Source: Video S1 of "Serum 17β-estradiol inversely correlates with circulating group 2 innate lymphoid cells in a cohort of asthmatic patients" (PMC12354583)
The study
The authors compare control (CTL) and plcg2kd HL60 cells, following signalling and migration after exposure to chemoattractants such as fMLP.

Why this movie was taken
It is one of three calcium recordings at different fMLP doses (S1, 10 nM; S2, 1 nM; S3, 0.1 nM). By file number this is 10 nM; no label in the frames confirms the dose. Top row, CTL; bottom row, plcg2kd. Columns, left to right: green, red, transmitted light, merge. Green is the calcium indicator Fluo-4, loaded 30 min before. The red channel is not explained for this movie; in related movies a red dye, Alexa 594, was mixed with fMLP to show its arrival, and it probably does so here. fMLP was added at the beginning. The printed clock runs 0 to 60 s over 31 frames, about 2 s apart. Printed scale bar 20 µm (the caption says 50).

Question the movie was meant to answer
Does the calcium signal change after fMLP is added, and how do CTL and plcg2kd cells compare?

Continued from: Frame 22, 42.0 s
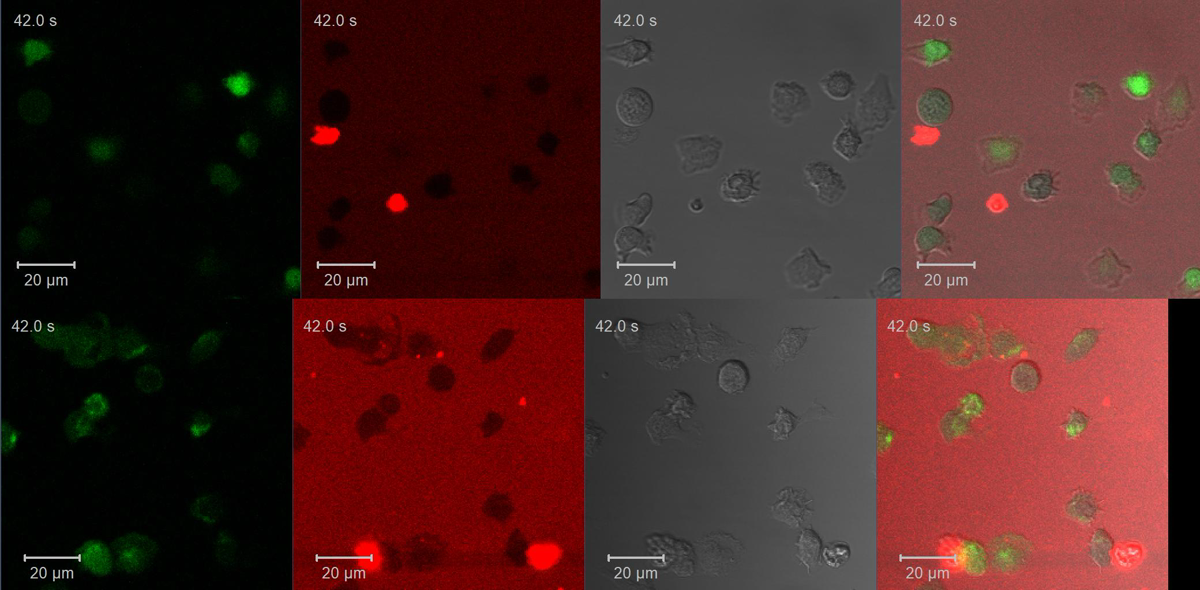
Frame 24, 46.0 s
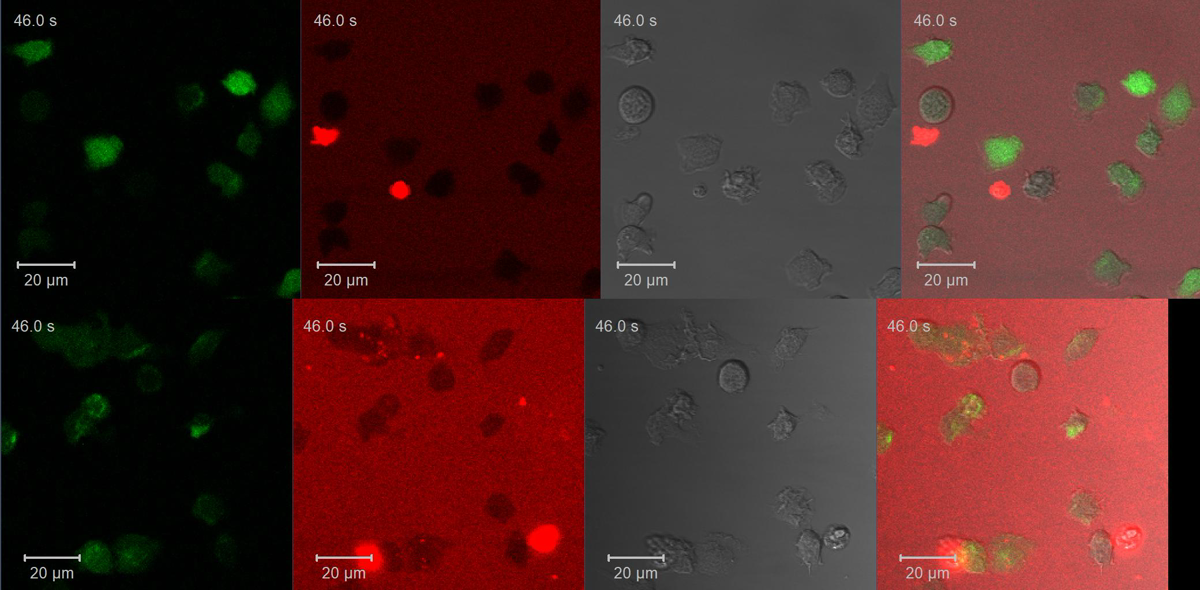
The CTL cells have probably not launched a second calcium response; their focal plane has now moved too, abruptly between 44 and 46 s. Fluo-4 signal jumps in the flat, polygonal cell left of centre, in the spread cell near the right edge and in the lower spread cell, and all three regain dark tracer-excluding silhouettes. The smooth round cell shows a smaller silhouette, as expected nearer the glass. These flat cells had partly left the optical section and may still hold elevated calcium, so their earlier dimming says little about clearance. The frilled cell below the centre and the round cell with projections are useful exceptions. Both exclude tracer before and after the shift yet stay at or near their starting Fluo-4 level, so their calcium probably did fall.

The plcg2kd cells show no new rise. Tracer-bright dots multiply among the folded sheets near the upper edge. They could be fluid caught in ruffles or taken up by macropinocytosis, but debris or pockets beneath the cells, newly in focus, would look similar.

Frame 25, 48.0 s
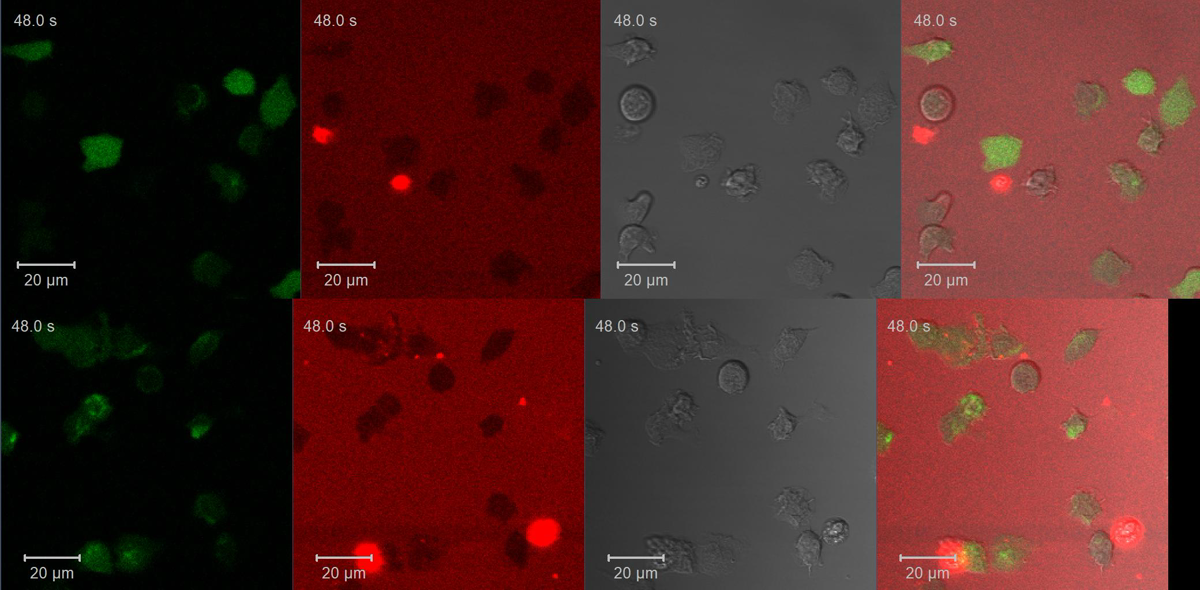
Neither population mounts a new calcium response. As the CTL optical section probably moves still closer to the glass, it shows how differently these cells adhere. The flat polygonal cell and the one near the right edge broaden both in Fluo-4 and as tracer-excluding silhouettes with lobed margins, as expected for wide lamellar footprints. The smooth round cell's silhouette shrinks again, and the frilled cell's becomes smaller and irregular, so both probably rest on narrower contacts. Fluo-4 remains uneven across the adherent cells: the polygonal, compact and field-edge cells stay bright while others with clear footprints are dim, suggesting cell-to-cell differences in calcium or dye loading.

In plcg2kd cells, many tracer-bright dots among the folded sheets fade while silhouettes, including the round cell's, darken, suggesting a slight focus shift away from the glass. The increase in dots I noted at 46 s was therefore probably focus rather than progressive fluid uptake, and favours pockets or debris near the undersides.

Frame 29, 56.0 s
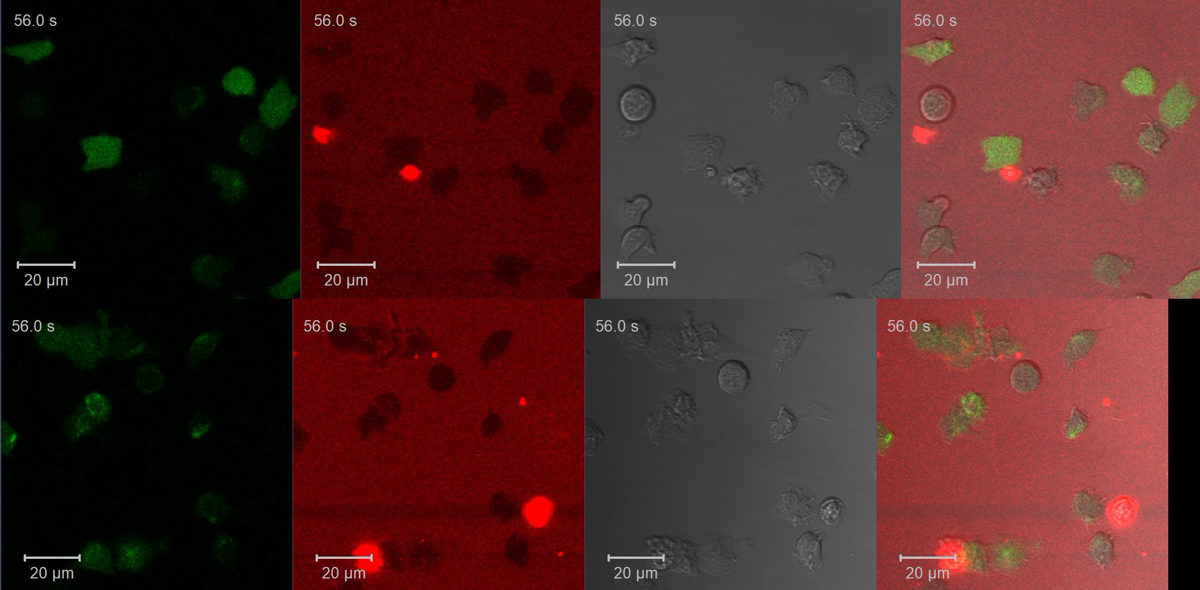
Both populations are in a quiet late phase: cells reshape, but none mounts a second calcium rise. The polygonal, compact and field-edge CTL cells keep clear Fluo-4 signal, while other attached CTL cells stay dim. The compact cell smooths its jagged outline, and the polygonal cell becomes squarer with sharper corners, probably as actin remodels its edges.

In plcg2kd cells, the small cell below and to the right of the smooth round cell draws in gradually, narrowing both in Fluo-4 and as a tracer-excluding silhouette. The round cell's silhouette stays nearly constant, so this is probably real retraction rather than another focus change. Dots among the folded sheets do not accumulate, which gives no support for ongoing fluid uptake.

Tracer-filled bodies in both rows drift at roughly 0.6–1 µm/s, ending beside the polygonal CTL cell and a ruffled plcg2kd cell. They are probably leaky dead cells carried by residual flow; contact alone does not show capture or phagocytosis.

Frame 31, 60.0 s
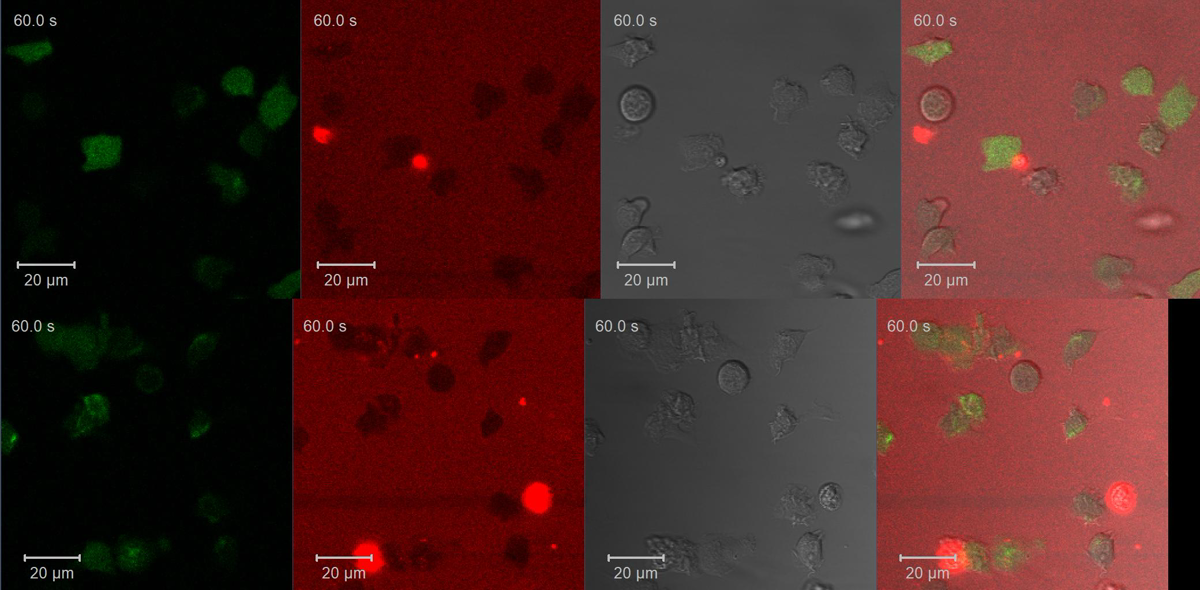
The recording ends with both populations in the quiet late phase. The polygonal, compact and field-edge CTL cells keep clear Fluo-4 signal, and no cell in either row mounts a second rise. In the plcg2kd rim-bright cell, the rim looks more broken and angular as its outline shifts, probably because ruffling redistributes dye-rich cytoplasm or organelles.

The two tracer-filled bodies do not settle where they met cells. Each continues at roughly 1.2 µm/s past the polygonal CTL cell or the ruffled plcg2kd cell, which stay put, so there is no sign of firm capture.

Overall, both populations show a fast calcium response. The plcg2kd cells end up dimmer at their peak and patchier, but they began dimmer: responding cells in both rows rise about sixfold from their own baselines. This movie alone therefore does not show that PLCγ2 amplifies the response; it does show that a response survives the knockdown, probably through other PLCs. The same plcg2kd recording is also the lower row of the 1 nM movie, so its dose is uncertain and the rows may not be matched. Cell loss, focus shifts and non-ratiometric dye add further uncertainty. Edge remodelling clearly persists in the knockdown.

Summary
In these neutrophil-like cells, fMLP binds a Gi-coupled receptor, and the released Gβγ is known to activate PLCβ2/3 (PMC9630474). The resulting IP3 releases stored calcium, and calcium entry follows. The movie shows only the Fluo-4 end of this chain. At 0 s most cells are dim. The presumed fMLP tracer arrives by 2 s and many loosely held cells are swept away. By 4 s most remaining cells in both rows brighten; two more CTL cells join at 6 s, one plcg2kd cell climbs until 10 s, and two smooth round CTL cells stay dim. Signal crests at about 6–10 s without a clear plateau and then fades. Cells that keep excluding tracer, in both rows, show that calcium is really cleared, probably by pumps; flatter cells also drift out of the optical section. The returns in plcg2kd at 36–38 s and in CTL at 44–46 s coincide with recovered silhouettes, so they are probably focus changes. Cells in both rows spread and ruffle through 60 s, without a population-wide second rise.

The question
Partly answered. Calcium clearly rises after fMLP: CTL cells are dim at 0 and 2 s, bright at 4 s and joined by others at 6 s. The plcg2kd cells respond too. Their typical peak is about a quarter dimmer than CTL and often patchy, but they started dimmer, and responding cells rise about sixfold in both rows (11 cells each). A weaker response per cell is therefore not established here. The plcg2kd signal fades somewhat more slowly (about half of peak left at 34 s, against about a third in CTL), but drift out of focus affects both. One small plcg2kd cell brightens late, at about 18–28 s. The comparison is also limited because the identical plcg2kd recording forms the lower row of the 1 nM movie, so its dose is uncertain; few cells remain, Fluo-4 is not ratiometric, plcg2kd cells met tracer slightly later, and settings may differ. A dose-matched repeat is needed to judge PLCγ2's share.

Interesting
1. The smaller smooth round CTL cell pushes out a lobe by 10 s and is elongated by 18 s, while its Fluo-4 signal stays flat and its silhouette dark until after 26 s. It probably polarizes without a large calcium rise. Its resting signal matches that of responders, which weakens poor dye loading as an explanation, though deformation by flow remains possible. Confidence is moderate. Test with a ratiometric indicator, receptor labelling and BAPTA.

2. The two-lobed CTL cell that becomes frilled switches on between 4 and 6 s and is back near baseline by about 26 s, still ruffling and excluding tracer, whereas the compact cell keeps about two thirds of its peak at 34 s. Calcium clearance varies between cells and ruffling outlasts it. Confidence is moderate. Test with volumetric calcium and actin imaging, with calcium entry or SERCA blocked.

3. The rim of one small plcg2kd cell keeps about three quarters of its peak signal at 34 s, when the smooth round plcg2kd cell has fallen to a third; the rim is still visible at 60 s. It could mark dye trapped in organelles or sustained local calcium. I favour trapped dye, with low confidence, since the rim appeared with the response. Test with cytosolic GCaMP, organelle markers and calcium chelation, and by checking for rims in more CTL cells.

